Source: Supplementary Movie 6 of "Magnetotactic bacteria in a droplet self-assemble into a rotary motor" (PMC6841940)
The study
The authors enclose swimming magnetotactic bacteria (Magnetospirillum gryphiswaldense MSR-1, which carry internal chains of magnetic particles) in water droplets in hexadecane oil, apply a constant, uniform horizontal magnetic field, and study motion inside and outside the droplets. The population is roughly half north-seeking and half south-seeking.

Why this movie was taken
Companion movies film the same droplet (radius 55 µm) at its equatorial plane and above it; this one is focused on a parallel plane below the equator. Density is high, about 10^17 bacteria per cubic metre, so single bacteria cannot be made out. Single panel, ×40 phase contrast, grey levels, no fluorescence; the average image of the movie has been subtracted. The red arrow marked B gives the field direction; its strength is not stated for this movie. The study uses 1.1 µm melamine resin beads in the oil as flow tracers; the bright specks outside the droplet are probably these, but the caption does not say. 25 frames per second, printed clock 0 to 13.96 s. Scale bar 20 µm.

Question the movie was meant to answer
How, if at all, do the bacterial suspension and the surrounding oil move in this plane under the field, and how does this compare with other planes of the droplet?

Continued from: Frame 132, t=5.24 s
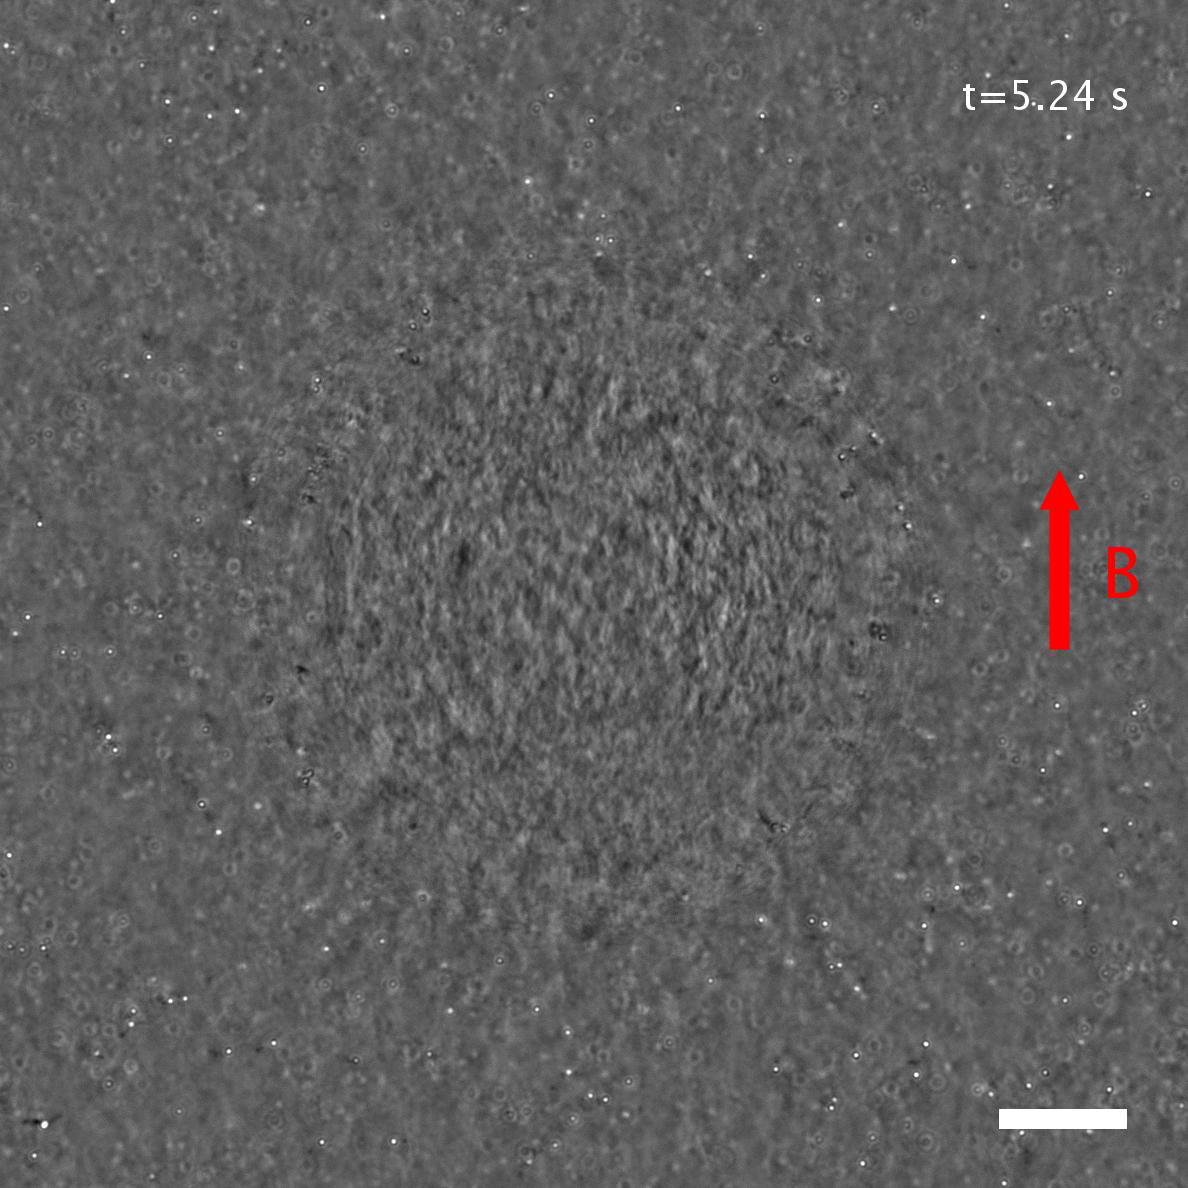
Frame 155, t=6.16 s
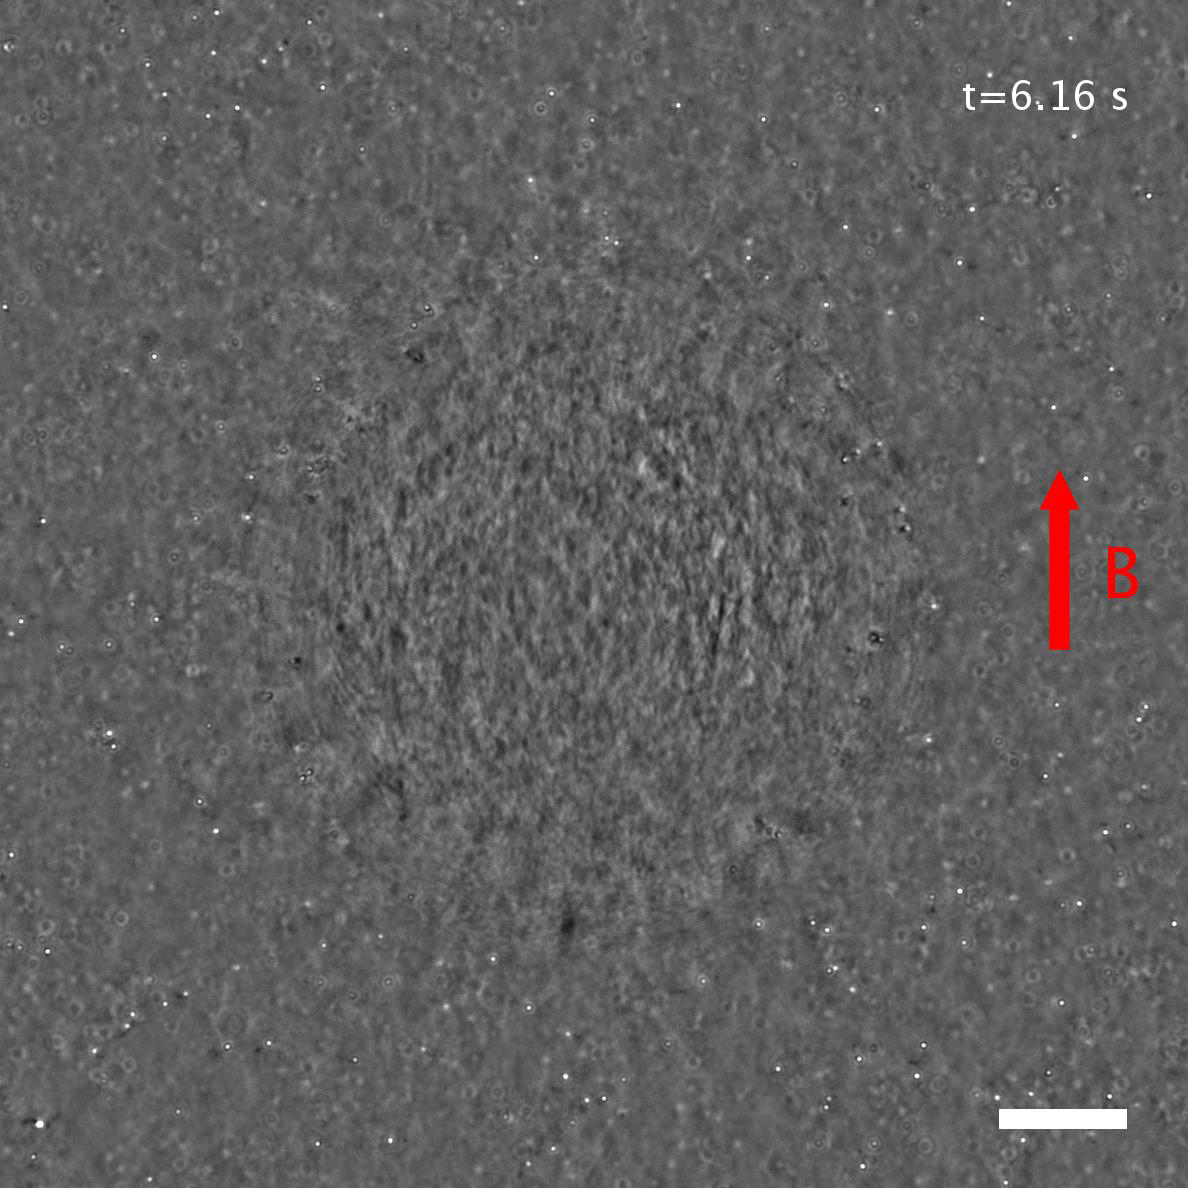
The bacteria still spin the suspension and the surrounding oil clockwise. Over 0.92 s, particles by the arrow-side edge move about 1 µm against B, and those by the opposite edge, though one covers about 1.5 µm, average only about a third as much along B. The flanks thus remain unequal. A dark patch at the rim of the pole B points away from, perhaps a clump of cells or debris, slides clockwise by about 3-4 µm. That matches the average drift of the grain around it and is several times the oil's speed, so the patch is probably carried by, or made of, the moving suspension.

A rough torque balance suggests why no net lean shows. Turning a droplet this size at the oil's speed in hexadecane takes about 3 × 10⁻¹⁶ N m, or some 5 × 10⁻²¹ N m for each of roughly 70,000 cells. With the average moment measured for this species, 2.4 × 10⁻¹⁶ A m² (PMC5472611), and an assumed millitesla field, an average tilt of about one degree would suffice.

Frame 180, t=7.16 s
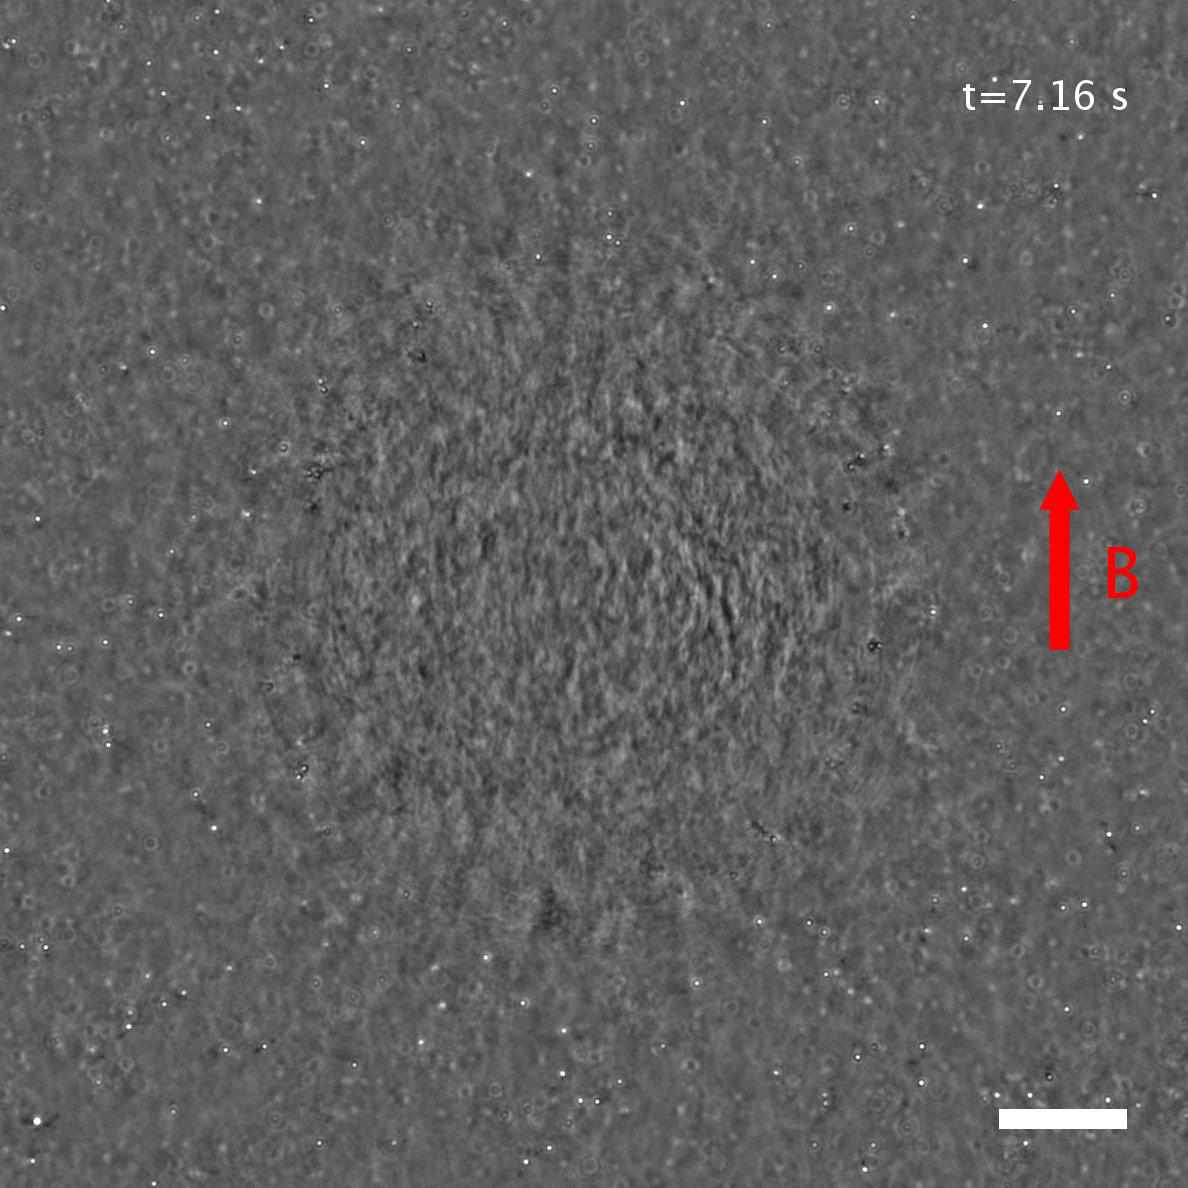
The bacteria keep supplying steady work while their local order fluctuates quickly. On the arrow-side flank the grain's average lean wanders by a degree or two from frame to frame, with larger swings in small patches and no sustained direction. At this density the cells sit about 2 µm apart, less than a typical body length, so neighbours probably jostle and reorient one another. In an assumed millitesla field, magnetic torque would turn a tilted cell back within roughly a tenth or two of a second. A small average tilt could therefore persist beneath these larger swings, but none is resolved.

The rotation averages out this unrest. The interior grain keeps drifting clockwise at very roughly 3 µm/s, and particles by the arrow-side edge move about 1 µm against B. Those by the opposite edge barely creep along B on average, although single particles cover more. The dark rim patch slides clockwise another 3 µm or so, again at the suspension's pace rather than the oil's, which supports its belonging to the suspension or moving with it.

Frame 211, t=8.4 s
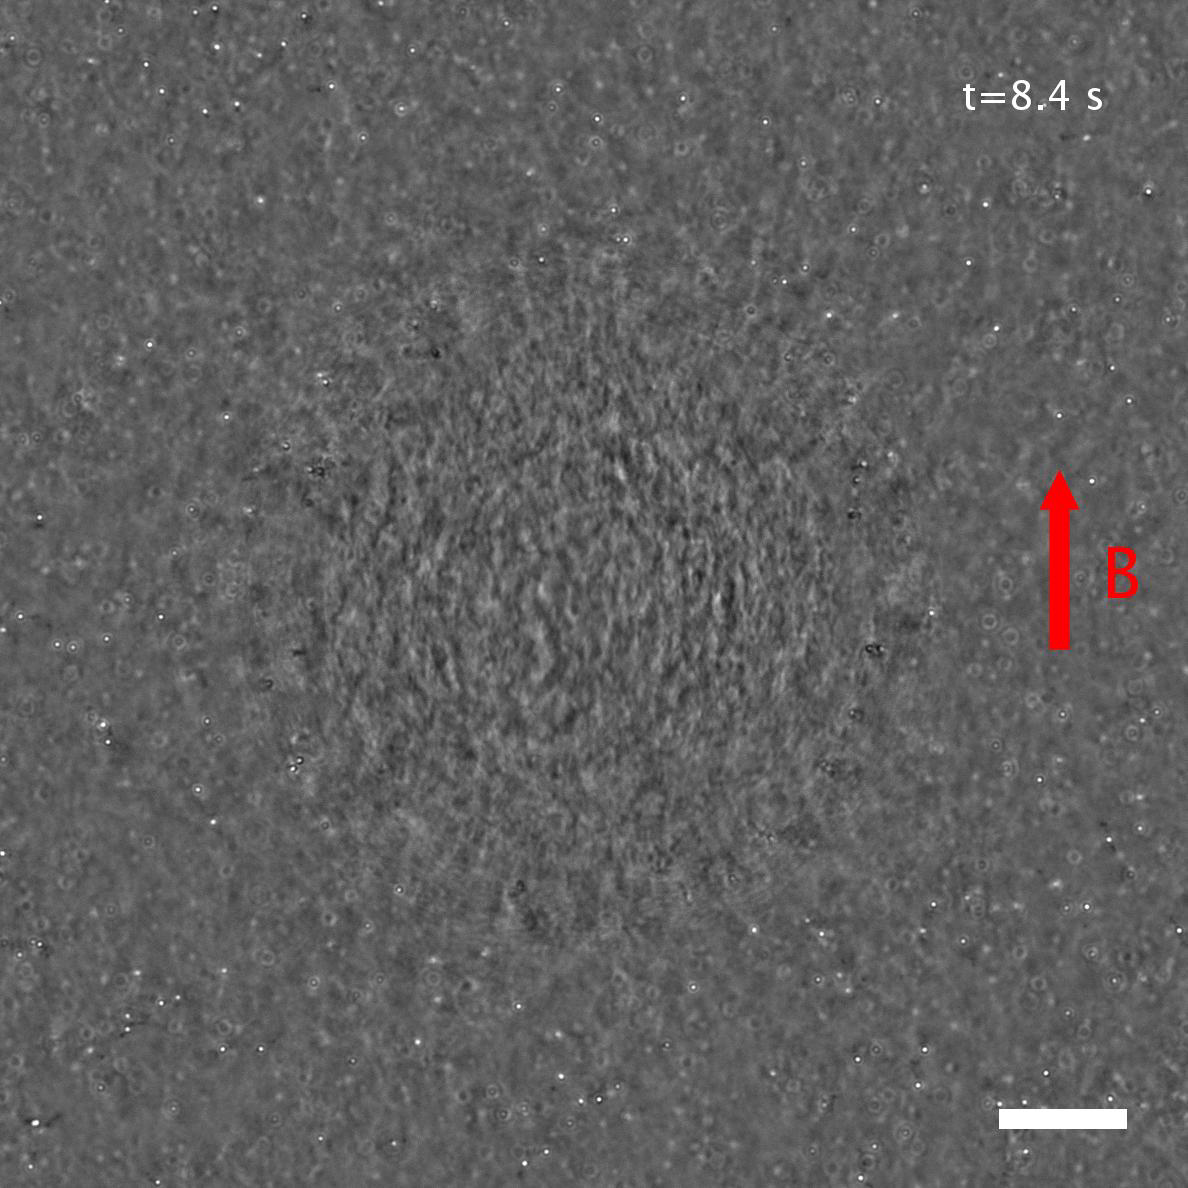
The bacteria sustain the clockwise vortex, and something inside the droplet keeps returning cells to its middle. At a typical few tens of micrometres per second, either group would cross the 110 µm droplet in about 3-5 s and then be held at its pole. More than 8 s into the movie, the grain near the centre is still being redrawn throughout this interval, so moving cells have not all left for the poles. The rotation itself is a likely reason: the interior grain drifts clockwise across both poles at 3-4 µm/s, which could sweep stalled cells off them. Swimming reversals or crowding at the poles could also contribute; this plane cannot separate these.

Outside, particles by the arrow-side edge move about 1 µm against B, and those by the opposite edge much less along it, while probable beads beyond the two poles shift about 0.6-1.5 µm in opposite sideways directions. At that pace the oil would need several minutes for a turn, whereas the core, moving faster on a smaller circle, would need about one. The dark rim patch drifts clockwise again by about 3 µm but becomes diffuse, perhaps a loosening cell clump or one leaving focus.

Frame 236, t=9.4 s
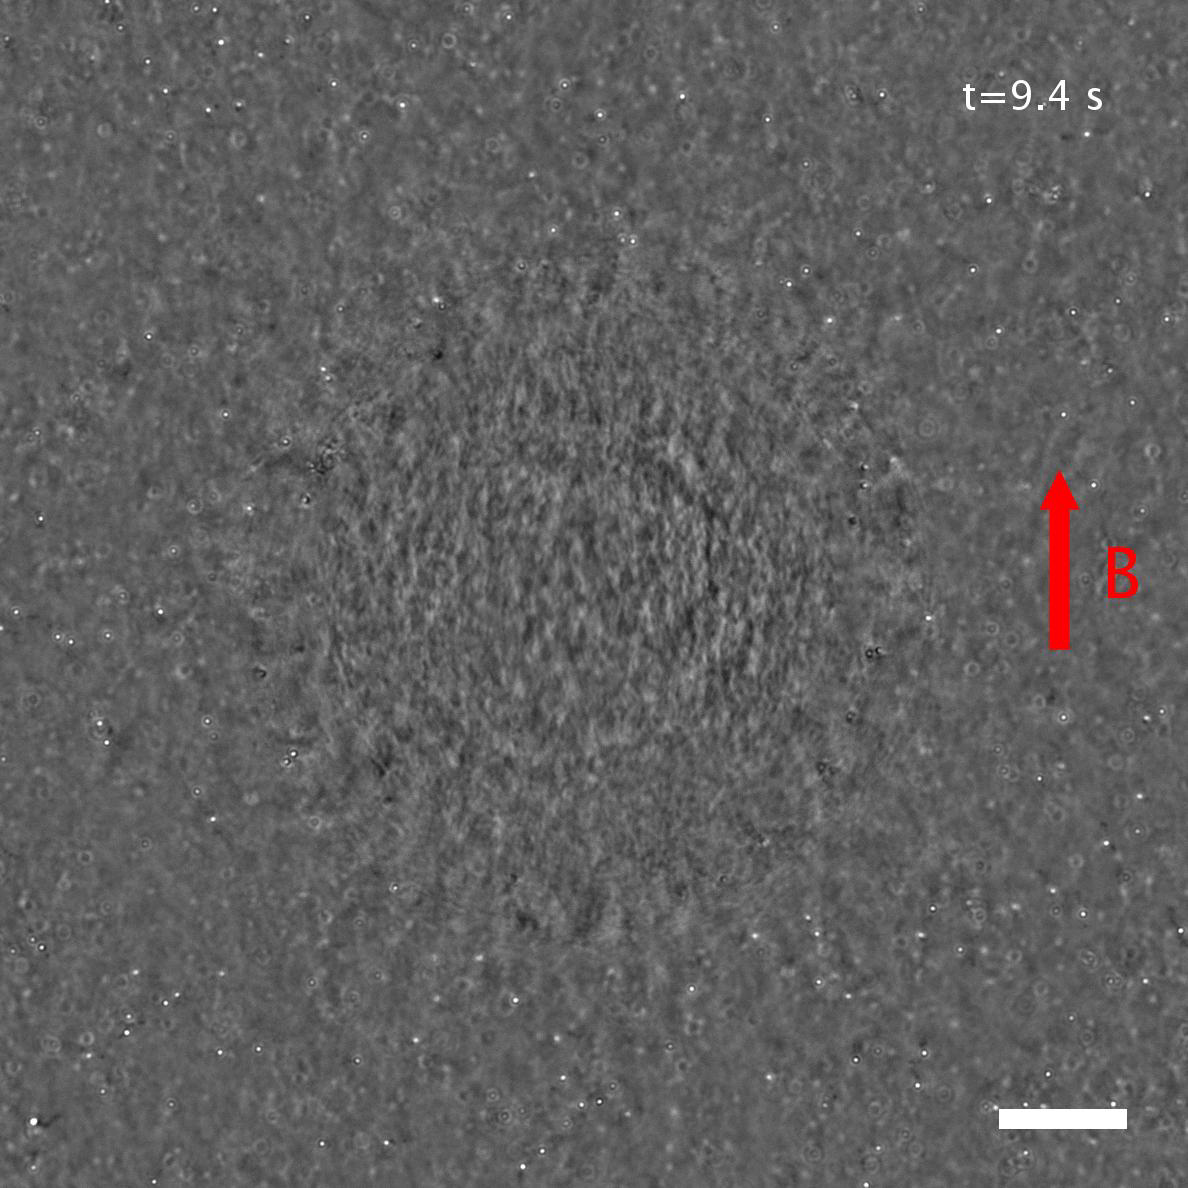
The bacteria keep the suspension and the oil turning clockwise, and the oil's drag is now more even around the droplet: particles by the arrow-side edge move about 0.7-1 µm against B, those by the opposite edge nearly as far along it, faster than before, and probable beads beyond the poles shift sideways in opposite directions. The interior drifts clockwise at very roughly 3 µm/s, a clear fraction of typical swimming speed. It is probably the organised remainder of efforts that largely cancel along B, and the more viscous oil outside follows more slowly.

Steady circulation here fits a droplet turning as a whole, driven by a net magnetic torque. Upper and lower halves turning oppositely would need little net torque, and only the other planes can decide between these.

The grain stays strongest on the arrow-side flank, leaning counterclockwise of B there late in the interval but not consistently. Curved dark bands appear and vanish, perhaps from brief crowding or droplet optics. Dark patches linger at the pole B points away from, changing shape, so exact tracking of one clump is less secure.

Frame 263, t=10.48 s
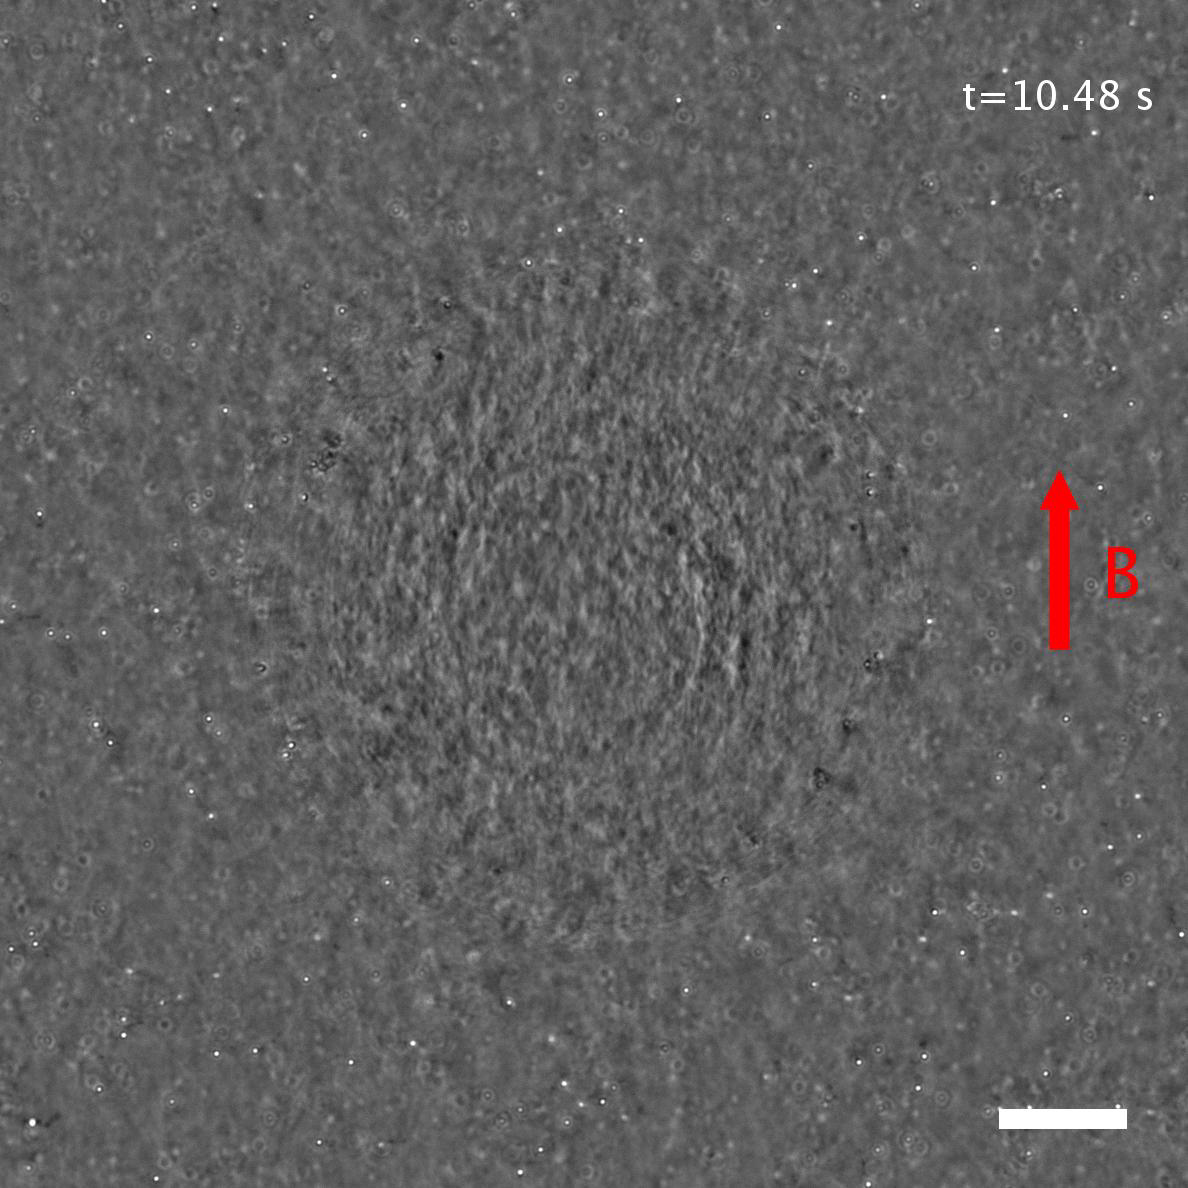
The bacteria hold the vortex to one handedness without visible hesitation. Inside, the grain drifts clockwise nearly everywhere. Outside, particles by the arrow-side edge move about 0.7-1.5 µm against B, several by the opposite edge about 0.5-1.3 µm mostly along it, and probable beads beyond the two poles shift about 1 µm in opposite sideways directions, all clockwise. A field and a round wall alone favour neither side, so something else must choose. A small initial swirl could deflect cells at the poles and reinforce itself, or the handed rotation of flagella and cell bodies near the interface could bias their turning. One droplet under one field direction cannot separate these.

The two flanks now drag the oil about equally. Water and oil turn the same way, with no sign of a counter-rotating layer at the wall, so the interface probably passes the cells' torque straight outward.

The grain on the arrow-side flank brightens and fades without a lasting lean. Curved bands recur at a similar radius, ending as a partial ring around the middle, which makes droplet optics likelier than brief crowding.

